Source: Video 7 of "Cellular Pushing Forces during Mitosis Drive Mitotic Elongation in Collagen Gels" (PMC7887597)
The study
The authors embed single human MDA-MB-231 breast cancer cells in 3D type I collagen gels, film them through mitosis, and test how dividing cells interact mechanically with the surrounding matrix, using drugs, laser cutting and simulations.

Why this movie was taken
It is the spindle-cutting experiment; a companion movie shows a control cut away from the spindle. Cells were synchronised with thymidine and then STLC, released, and encapsulated at prometaphase in a 3 mg/mL collagen gel. Green is GFP-alpha-tubulin (microtubules), red is RFP-histone (chromosomes), yellow is fluorescent microbeads (about 1.5 µm on average) trapped in the gel. The collagen itself is not shown. Single panel, confocal; printed labels give the stage (first "Metaphase", finally "After ablation"). An 800 nm laser was used to sever the spindle once the cell entered anaphase. The white line marks the ablated region; white arrows mark selected microbeads. The large curved yellow object is not explained. Scale bar 10 µm. The frame interval is not stated and no clock is visible.

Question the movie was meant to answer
Does cutting the spindle in anaphase affect the positions of beads in the surrounding gel, and if so, which beads and in what direction?

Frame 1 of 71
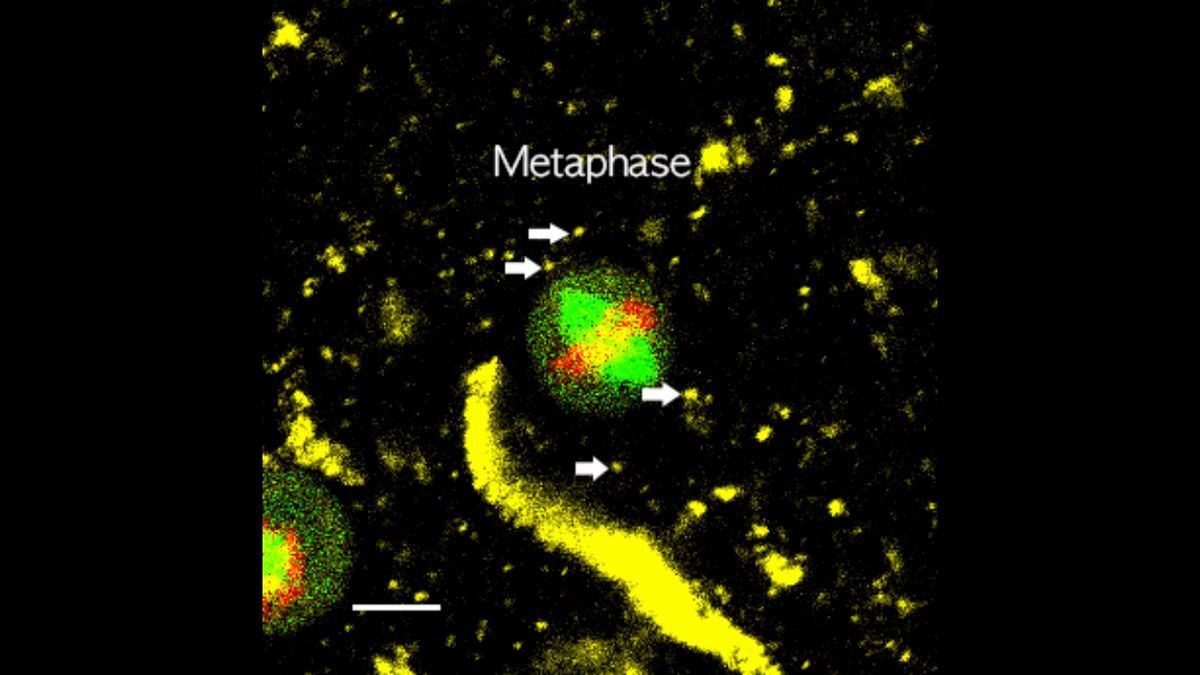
A rounded MDA-MB-231 cell, about 16 µm across, sits in metaphase within a collagen gel that is visible only through its trapped beads. GFP-tubulin marks a bipolar spindle and RFP-histone a chromosome plate across its middle; the mixed signal there is microtubule-chromosome overlap, not beads. The cell has therefore rebuilt bipolarity after STLC, which blocks the kinesin Eg5 and leaves monopolar asters. The neighbouring cell, with chromosomes around a tubulin core, may still be monopolar or may be seen pole-on.

In metaphase, kinetochore fibres hold sister chromatids under balanced tension. At anaphase, cohesin is cleaved, the chromatids move poleward, and sliding of antiparallel interpolar microtubules drives the poles apart. This spindle already spans nearly the whole cell, so its poles lie close to the cortex and further elongation could plausibly push the cell ends into the matrix. Cortical tension, osmotic pressure and the contractile ring also shape the cell, so outward force need not come from the spindle alone.

Cutting the spindle in anaphase tests its share: if it bears compressive load, nearby gel should recoil inward. Two arrowed beads lie beyond one pole, one beyond the other, and one off-axis, allowing direction to be compared. This single frame gives only their starting positions.

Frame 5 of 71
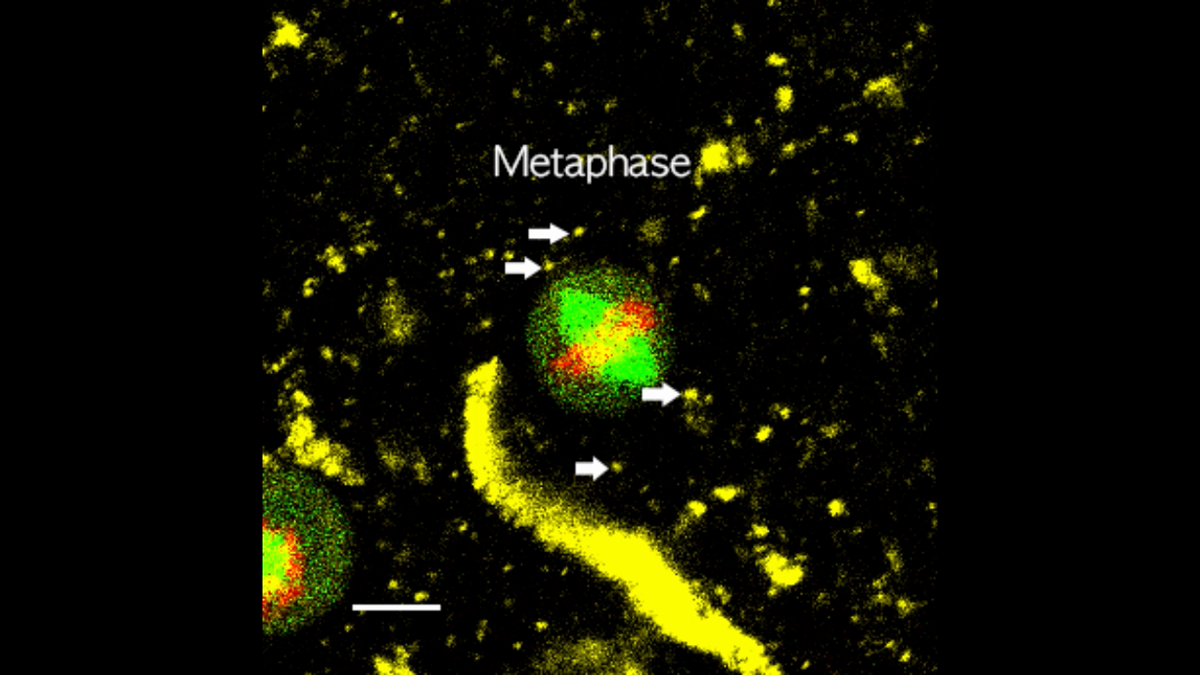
The cell shows no progress through mitosis here: the chromosome plate is still unsplit, the spindle poles are no farther apart, the cell outline is unchanged, and all four arrowed beads are where they started. Even the fine grain of the image repeats, so this is probably one metaphase image held on screen. It therefore cannot show that the spindle is at steady length or that the gel is mechanically quiet, and it gives no measure of normal bead drift before the cut.

One refinement to the first note: of the two beads beyond the same pole, only the one nearest the cell lies close to the spindle axis. The farther one sits roughly 30° off it, and the bead on the opposite side of the cell about 40° off. If the spindle pushes mainly along its axis, the two near-axis beads should respond most clearly, with the others showing how widely the gel spreads that load.

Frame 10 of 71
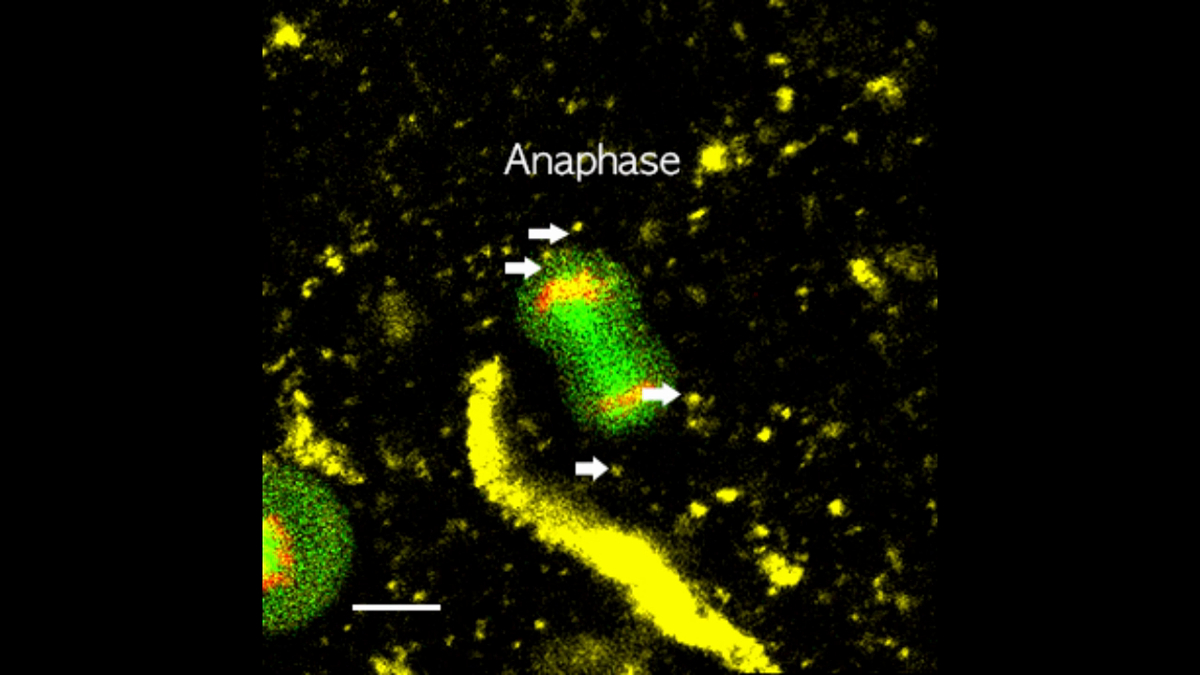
The cell has entered anaphase and is lengthening against the gel. The plate has split into two chromatid masses about 14 µm apart, with tubulin filling the space between them, as expected of a central spindle. The cell has stretched from about 16 to 22 µm, narrowed, and begun to indent slightly at its middle.

All four arrowed beads have moved outward: the one touching the upper pole by roughly 1 µm, the others by about 0.5 µm. Meanwhile, some unmarked beads beside the cell's upper flank have shifted slightly inward, whereas distant beads barely move. The gel is thus being pushed at the poles and probably drawn in at the narrowing flank. Interpolar sliding could drive the push, but so could equatorial contraction squeezing cytoplasm poleward; the coming cut must separate them.

The division axis has turned by about 15°, so my earlier off-axis angles no longer hold: the bead nearest the upper pole is now the best aligned, and the one beyond the lower pole less so.

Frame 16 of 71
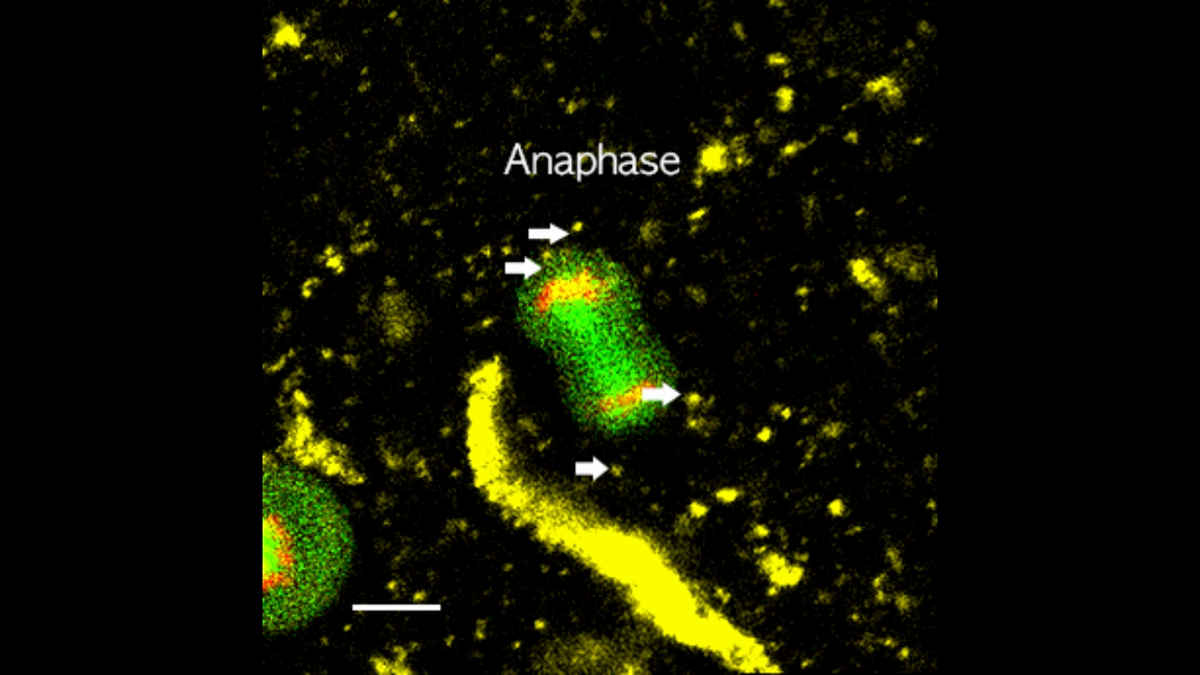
The cell stays at the same point in anaphase: chromatid separation, the shallow indentation at its middle and the positions of all four arrowed beads are unchanged. The fine grain of the image repeats as well, so this is almost certainly one anaphase image held on screen, not a spindle stalled against the gel.

It therefore says nothing about how fast the cell is elongating or whether the displaced gel would relax by itself. Its value is as the reference state before the cut: the tubulin-rich midzone is still continuous between the chromatids, and the beads beyond the poles remain displaced outward. With only one anaphase time point so far, any bead movement after the cut will include whatever elongation and furrowing continue meanwhile. Inward movement near the poles would oppose the earlier trend, so it would be more telling than further outward movement.

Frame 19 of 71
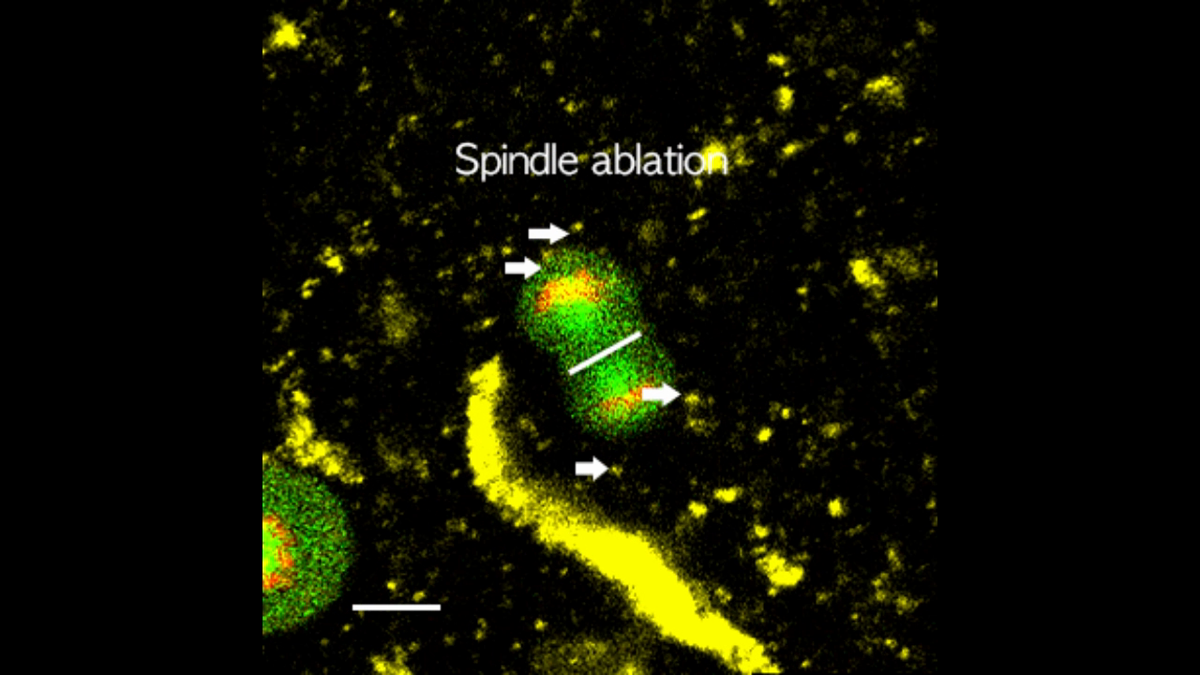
The laser has probably broken the mechanical link between the two half-spindles. Tubulin that was continuous through the midzone is now depleted across a gap of roughly 5 µm around the cut line, leaving a tubulin-rich mass beside each chromatid set. Severed microtubules generally lose their newly exposed plus ends quickly, which could widen the gap beyond the cut, but bleaching of GFP-tubulin would also darken it, so dimming alone does not prove severing. The cell keeps its outline and diffuse tubulin, which argues against gross rupture.

The chromatid masses remain about 14 µm apart, and all four arrowed beads stay essentially at their anaphase positions. No inward recoil is resolved yet. That does not rule out spindle load: the delay after the cut is unknown, and cytoplasm and collagen may relax slowly. The marked line spans the whole waist, so damage to the equatorial cortex is also possible. Its indentation persists, perhaps slightly clearer on one flank, so cortical contraction could still hold the cell elongated.

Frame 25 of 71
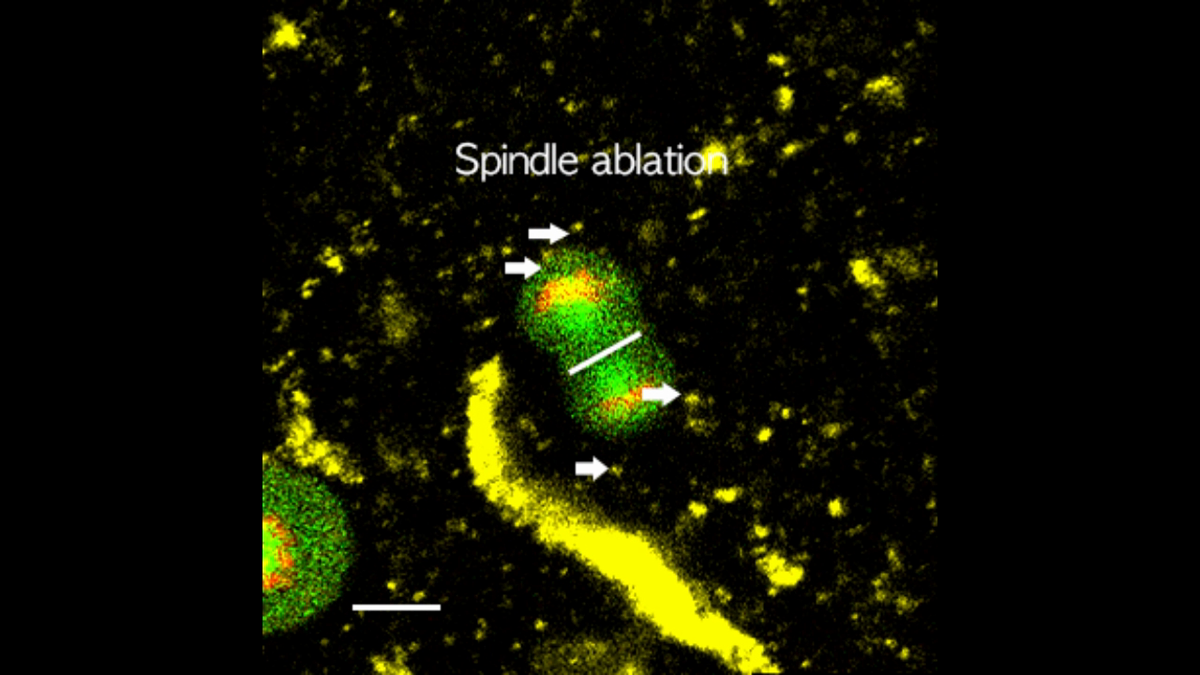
The cell shows no further response to the cut: the tubulin-poor gap, the chromatid masses, the waist indentation and all four arrowed beads are unchanged. The fine grain also repeats, so this is almost certainly the single ablation image held on screen. It cannot show that the gel resists recoil, and the gap's persistence cannot separate severing from bleaching, because no biological time need have passed for microtubules to regrow or fluorescent tubulin to refill it.

The next distinct image should help. If midzone sliding was pushing the half-spindles apart, cutting it should stall them or let them fall back, and beads beyond the poles could follow inward. If astral microtubules pulled by cortical dynein dominate, separation could continue; in PtK cells, damaging the central spindle even sped up pole separation. Outward bead movement with a deepening waist would instead favour cortical contraction.

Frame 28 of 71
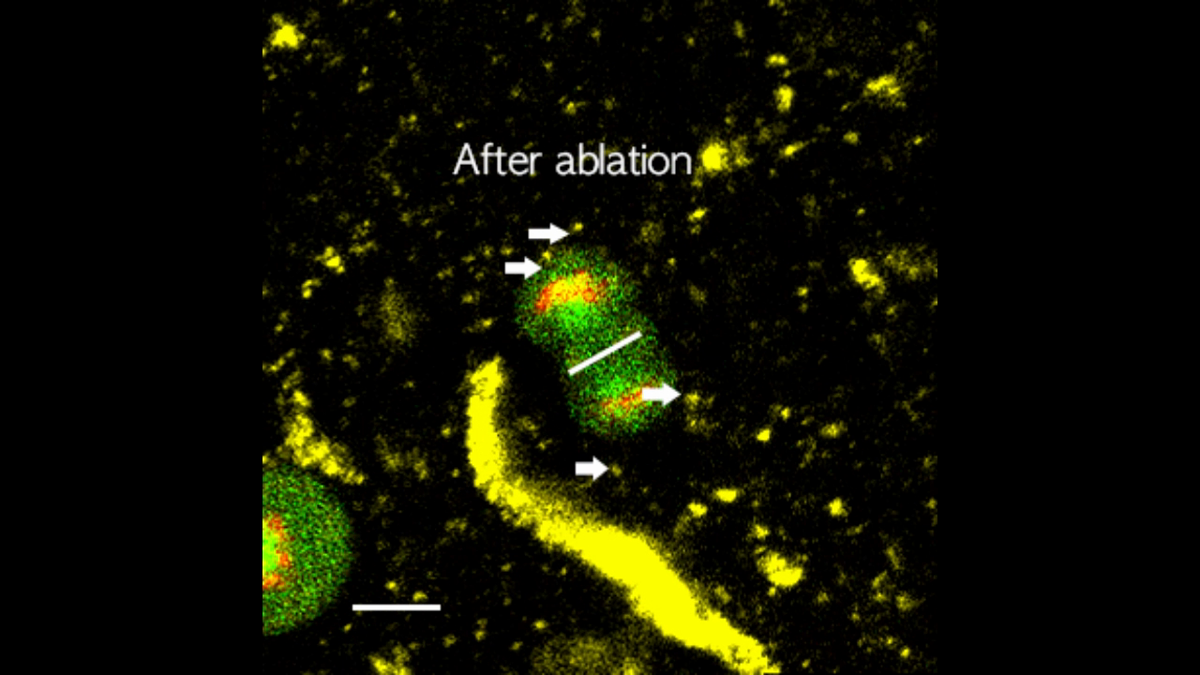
The cell is losing GFP-tubulin, and not only from its severed half-spindles. The signal has fallen well beyond the cut line: the lower half-spindle has dimmed by nearly a third, and the upper one is weaker and confined closer to its chromatids. Cut-end shrinkage toward the poles could thin the half-spindles, and bleaching confined to the line could not. But microtubules that disassemble should feed tubulin into the cytoplasm, whereas the cytoplasm beside the spindle has itself dimmed by about a fifth. RFP-histone in the same cell is nearly unchanged and the neighbouring cell's tubulin is steady, so a focal change or general fading explains little. Bleached tubulin spreading by exchange, or soluble tubulin leaking through a laser wound, probably adds to any true depolymerisation. There is no sign of the midzone being rebuilt.

The chromatid sets have neither fallen back nor clearly separated further, and all four arrowed beads stay within about 0.1 µm of their positions. The gel therefore shows no resolved recoil in this first distinct image after the cut. Probably little time has passed, or the waist cortex is still holding the cell elongated; collagen could also have yielded plastically. The waist has not clearly deepened, so contraction is not yet visibly taking over.

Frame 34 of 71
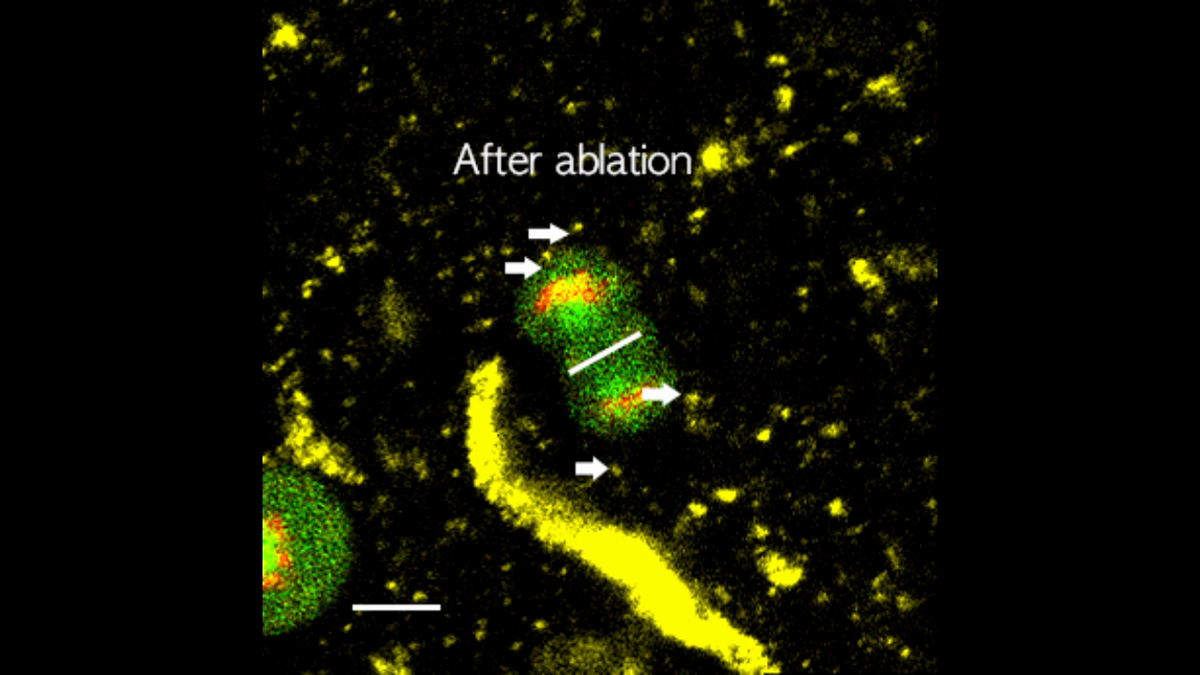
The cell and gel show no change over this interval: the faded half-spindles, the spacing of the chromatid sets, the shallow waist and all four arrowed beads are as before. The fine grain repeats too, so this is almost certainly the same post-cut image held on screen. It therefore cannot show that the half-spindles have stabilised or that the gel has settled at its displaced position.

The microtubule loss noted earlier does hint at the time since the cut. In other cells, severed plus ends typically shrink at roughly 10 to 30 µm per minute, so clearing a few micrometres needs only seconds to tens of seconds. If the fading is real shrinkage, spindle support could thus have gone while cytoplasm and collagen, which can relax over minutes, had barely responded. The absence of resolved recoil is still weak evidence against spindle load.

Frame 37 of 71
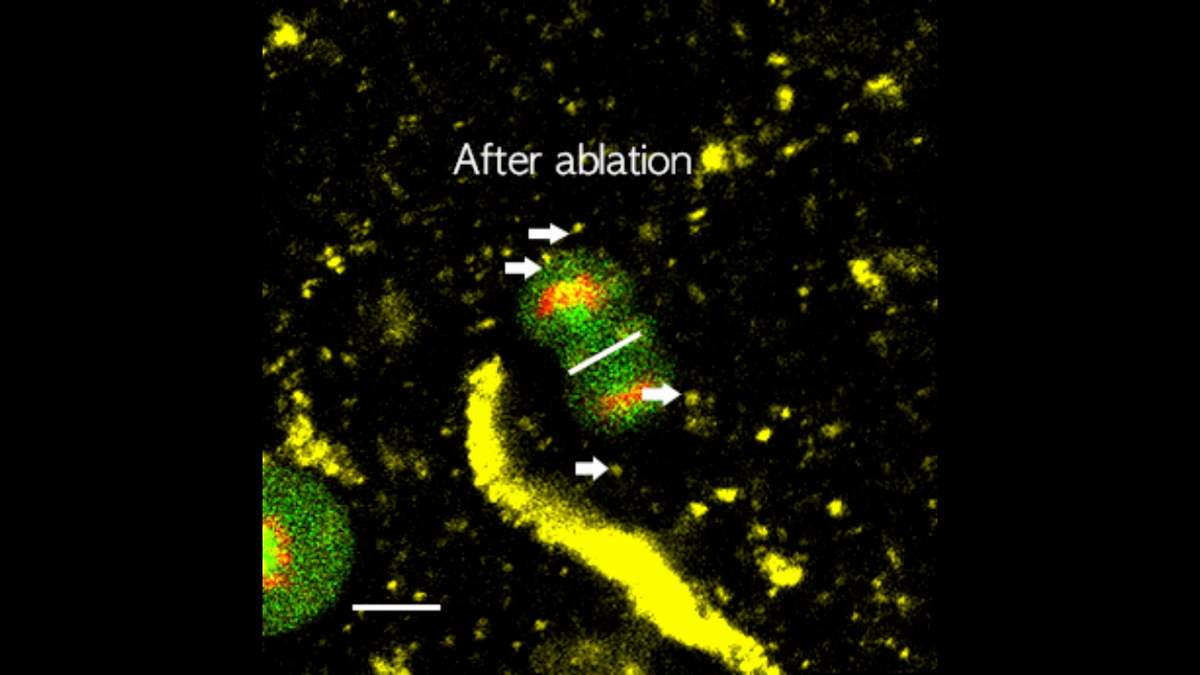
The half-spindles have begun to fall back toward each other, and the gel at the upper pole has begun to follow inward. Each chromatid set has edged 0.3 to 0.4 µm toward the cut, bringing them from about 14 to 13.2 µm apart. The bead touching the upper pole has moved inward by 0.2 to 0.3 µm. The other three arrowed beads shift inward by about 0.1 µm or less, while distant beads stay put, so whole-field drift is unlikely. Unmarked beads on the cell's flanks have not clearly moved.

The bead shifts are close to the resolution limit, but together they reverse the outward anaphase trend, as expected if the spindle had been carrying compressive load and the stretched cortex and displaced collagen are now relaxing. The cell's own length is no clear guide: its lower end may have drawn in slightly, but its upper end has not measurably moved. GFP-tubulin beside the chromatids has weakened again, through microtubule loss, bleaching or leakage. The waist has not clearly deepened; added equatorial contraction would be expected to push the ends outward.

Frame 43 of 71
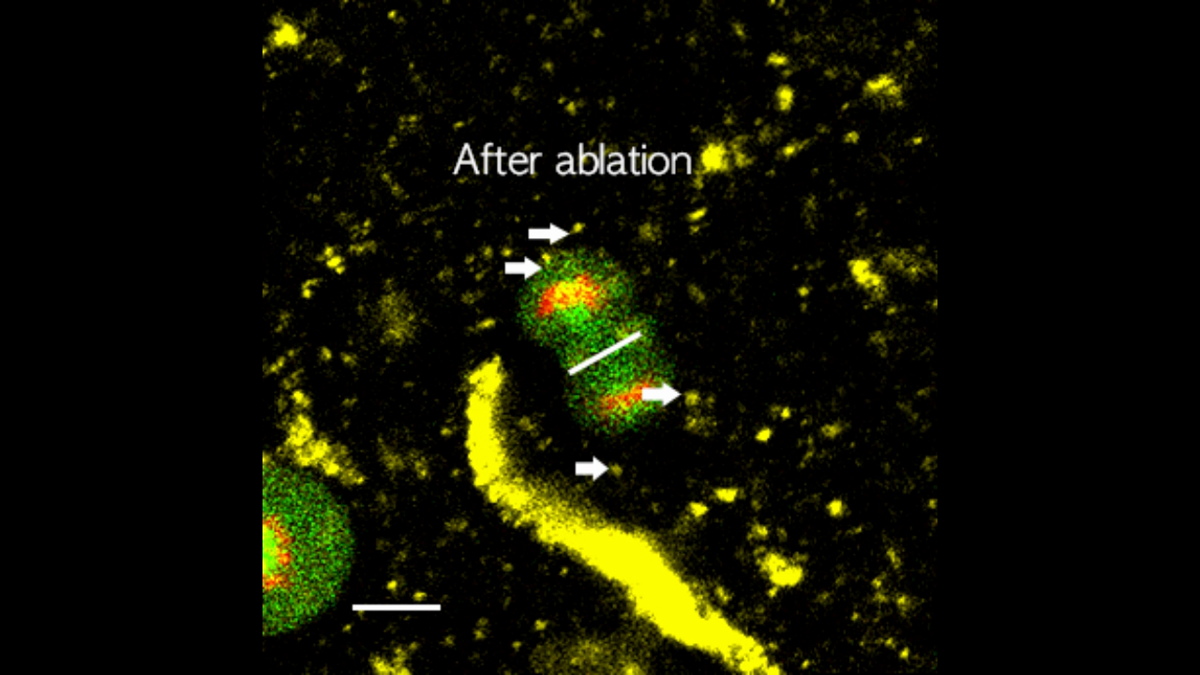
The cell and surrounding gel show no further change: the chromatid spacing, the weak tubulin beside each set, the shallow waist and all four arrowed beads match the previous image down to the fine grain. This is almost certainly one post-ablation image held on screen, so it does not show that the half-spindles have stopped falling back or that the gel has reached a new balance.

The slight inward movement therefore still rests on a single distinct time point, and the repeats add no confidence to it. If the cell and collagen are relaxing after losing spindle support, the next distinct image should show the pole-side beads farther inward, probably by smaller steps as viscoelastic recoil slows. A return outward would instead suggest measurement scatter or renewed pushing, for example from equatorial contraction.

